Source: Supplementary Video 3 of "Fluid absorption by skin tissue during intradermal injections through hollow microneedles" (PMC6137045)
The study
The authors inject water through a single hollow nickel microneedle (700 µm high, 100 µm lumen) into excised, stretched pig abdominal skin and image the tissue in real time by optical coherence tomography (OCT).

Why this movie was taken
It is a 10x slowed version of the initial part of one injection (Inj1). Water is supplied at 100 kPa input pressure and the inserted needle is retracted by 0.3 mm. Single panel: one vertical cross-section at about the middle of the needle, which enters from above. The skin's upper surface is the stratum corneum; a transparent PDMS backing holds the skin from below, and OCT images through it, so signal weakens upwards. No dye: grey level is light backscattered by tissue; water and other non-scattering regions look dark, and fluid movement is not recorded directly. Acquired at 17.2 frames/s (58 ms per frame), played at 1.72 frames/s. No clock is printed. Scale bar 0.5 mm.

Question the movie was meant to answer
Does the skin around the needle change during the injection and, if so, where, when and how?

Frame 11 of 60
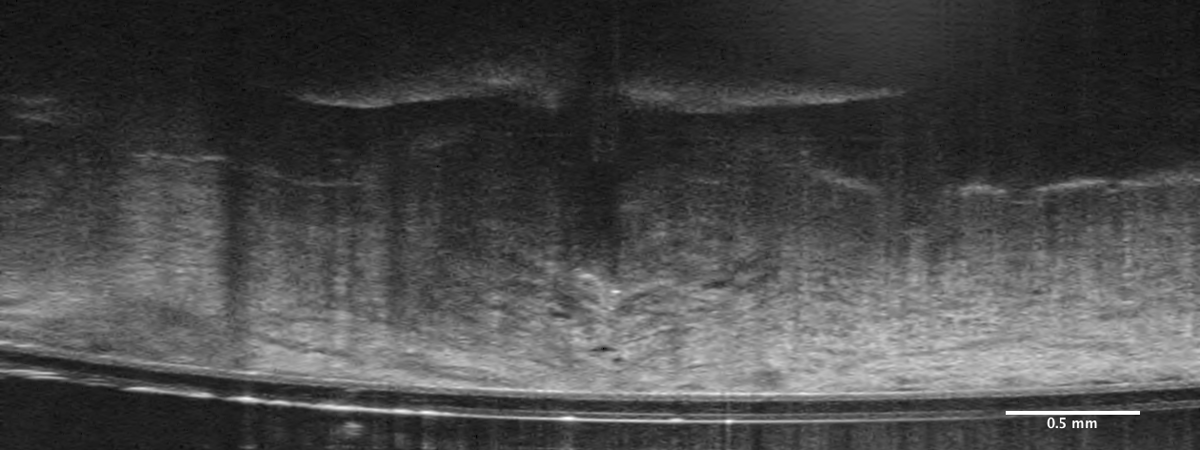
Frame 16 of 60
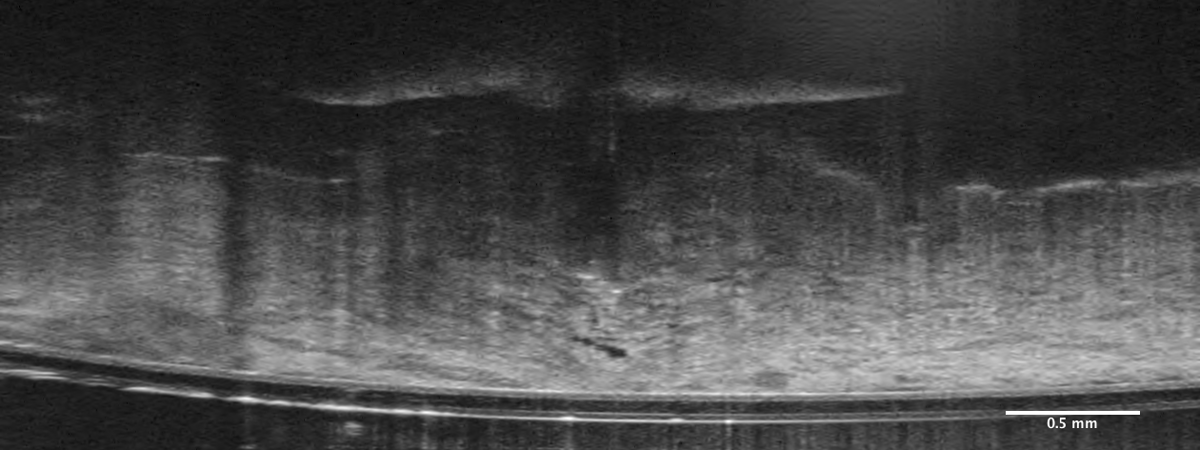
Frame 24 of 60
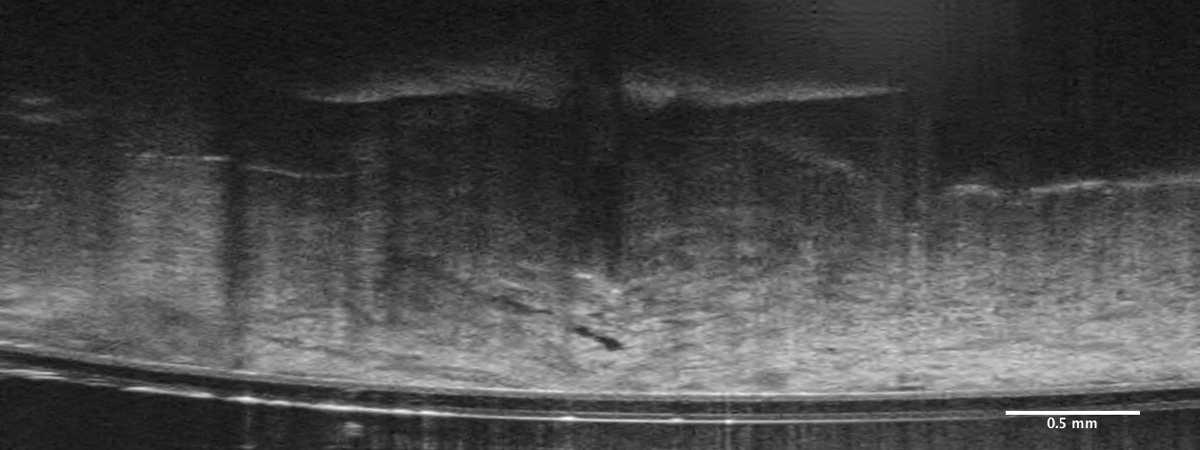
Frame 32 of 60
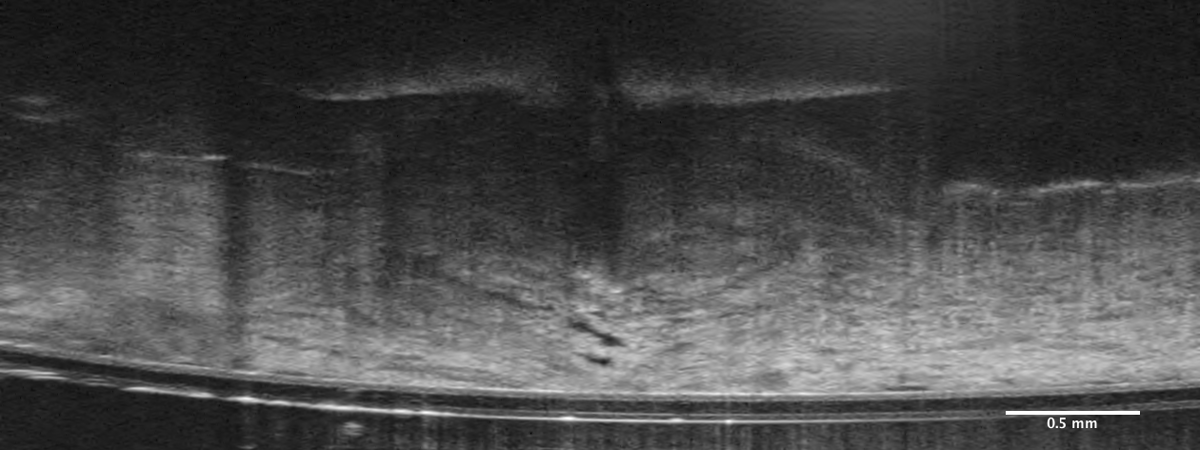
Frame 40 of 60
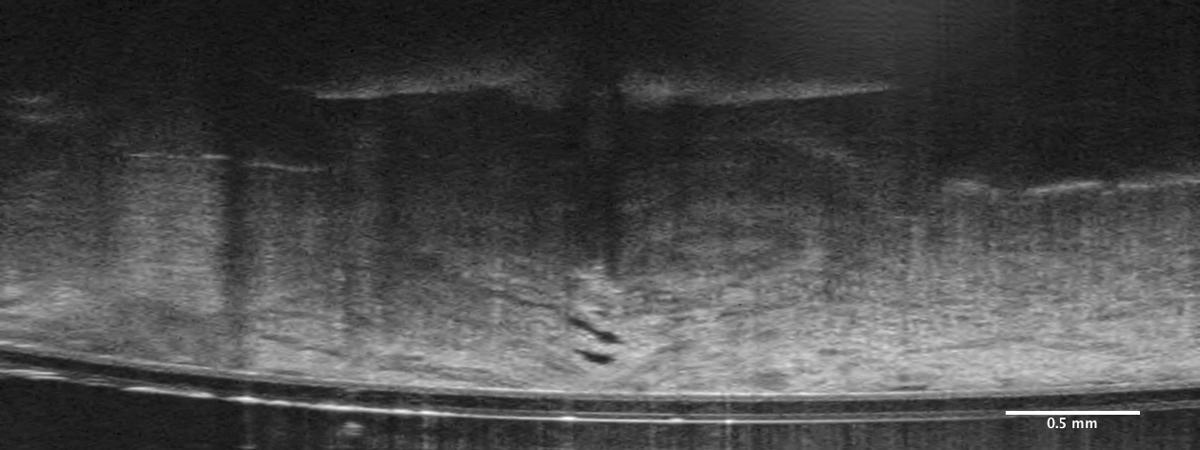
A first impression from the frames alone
Fluid-like spaces open one beneath another while tissue above them is pressed toward the fixed tip. A slit opens under an earlier one near frame 11, and another opens under the merged cleft near frames 27-32. The newest then grows (to about 0.15 mm) while the upper opening narrows slightly and the lateral one thins. Tip and PDMS stay still, so the layer below is thickening and the layer above is squeezed against the outlet. A source at the tip would be expected to enlarge the nearest cavity first. Here opening moves away from the source, with scattering tissue between the spaces. A possible mechanism is that swelling below closes the upper space against the needle and shifts flow to a deeper plane. Fluid itself is not seen.

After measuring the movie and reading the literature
Swelling below squeezes skin against injecting needle
In two filmed injections of water into pig skin, tissue swelling beneath a pulled-back needle pushed the slit under the tip upward and narrowed or closed it, and in one of the two a second large slit opened below the first.

What cannot be tested comes first: fluid is invisible, there is one plane, and no retraction without water was filmed. Two injections were available.

The observation is real in the movie. After the needle is withdrawn by 0.3 mm, short slits appear around its tip (frames 7-9); a deeper slit merges with one beneath it by about frame 14; a separate slit opens lower at frames 27-29. The lowest grows from 25 to 289 px, 0.15 mm wide, while the upper main lobe falls from about 170 to 93 px. Windows beside the needle stay free of dark pixels.

Tissue between tip and upper slit thins from 204 to 147 µm while the PDMS stays still. On the needle axis a narrow layer lengthens by about 20 px, only about 11 px of it slit, and the 63 px above shortens by about a third. By 55 s the upper slit has almost gone and the layer beneath the lower one has grown from 108 to 203 µm; the lower slit narrows from 46 to 35 µm but stays open.

The second injection repeats the lifting and narrowing but not the stack. Its one main slit falls from 13 to 4 px while tissue beneath swells and brightens. Stacked slits are therefore 1 of 2; a slit narrowed over swelling tissue is 2 of 2. Shortening above the slit is weaker there, and one column gave no clean trend.

The proposed valve is not supported. In the one case that can test it, the lower slit opens while the upper is widest and the upper narrows afterwards. Squeezing reads better as a consequence of deep swelling than as its cause. The nearest spaces also opened first.

Needle damage may choose where tissue parts: in both injections the slits lie mostly in the needle's former column and the front stays within about 20 px of its former depth. This is inference.

The source paper holds most of the mechanics. Its text reports a V-shaped front leaving the tip, and its strain maps plot compression under the tip above expansion for both injections, including this one (Fig. S8; Fig. S6; Fig. 4a). What it does not describe is the order and closing of the slits, and 'stayed stationary' does not fit the part that keeps rising. Progressive micro-delamination is known from injected aortic wall. This is a modest refinement. Volumetric OCT and a dry retraction would test it.

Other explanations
1. Needle damage or the vacated needle track sets where slits open (about 0.5 as a contributor; compatible with the above). FOR, 2 of 2: tip reflections before retraction lay at (582,353) and (615,368) in Inj1, (301,233) and (319,240) in Inj2; the slits under the tip lie mostly in that column and the front apex stays within about 20 px of that depth. The paper infers a tissue plug and ring crack. AGAINST: C1 extends sideways past the footprint; C2 opens 1.2 s after retraction; the Inj2 slit lies above, not at, the old tip depth.
2. One cavity drifting through the plane (about 0.15). AGAINST: C1 and C2 coexist across a bridge of near-constant thickness. Needs volumes; cannot be run.
3. Recoil or suction after retraction without water (about 0.15). AGAINST: thickening continues for 55 s, and expansion volume follows injected volume (Fig. 6a). Needs a dry control; none.
4. Artefact: shadow, fading, refractive index (<0.05). Beam from below, PDMS still, and index change limited to about 3% against a near-doubled layer.
5. Compression valve that diverts flow deeper (about 0.1). Order of C2 and C1 is against it; flow not mapped.

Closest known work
PMC6137045 (source, opened). Same: expansion front leaving the tip, and compression under the tip plotted in both injections (Figs 4a, S6, S8). Left as new: the slit-by-slit order (1 injection), slit narrowing or closure (2 injections), and its measured course to 55 s.
PMC13308357 (aortic wall injection preprint; abstract and passages opened). Same kind: pressurised fluid in layered poroelastic tissue, 'progressive micro-delamination'. Differs: artery, inferred from pressure drops with synchrotron imaging; no closure against a needle in the passages read.
PMC5454344 (poroelastic cylinder theory) and PMC12363334 (intradermal bleb and cargo): abstracts only, no slits.
Seven open-access searches found nothing nearer; engineering journals outside PMC were not reachable.

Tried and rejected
Optical flow gave no output; block matching used instead, with drift of about 3-5 px in still tissue and up to 14 px in weak-signal rows. The automatic tip pick in Inj1 jumped between reflections. My hand-placed Inj1 tip marks in a check were about 14 px too deep; a check positions are used. Datum row 290 is only roughly the right tip rim. Dark area in Inj1 before retraction is the needle itself and is no baseline. Inj2 edge tracking was usable only at x 296-308; x 290-300 was erratic and x 304-316 followed another slit. Flow diversion rejected on order of events. The paper's strain figures in the supplement lowered my novelty and interest scores.

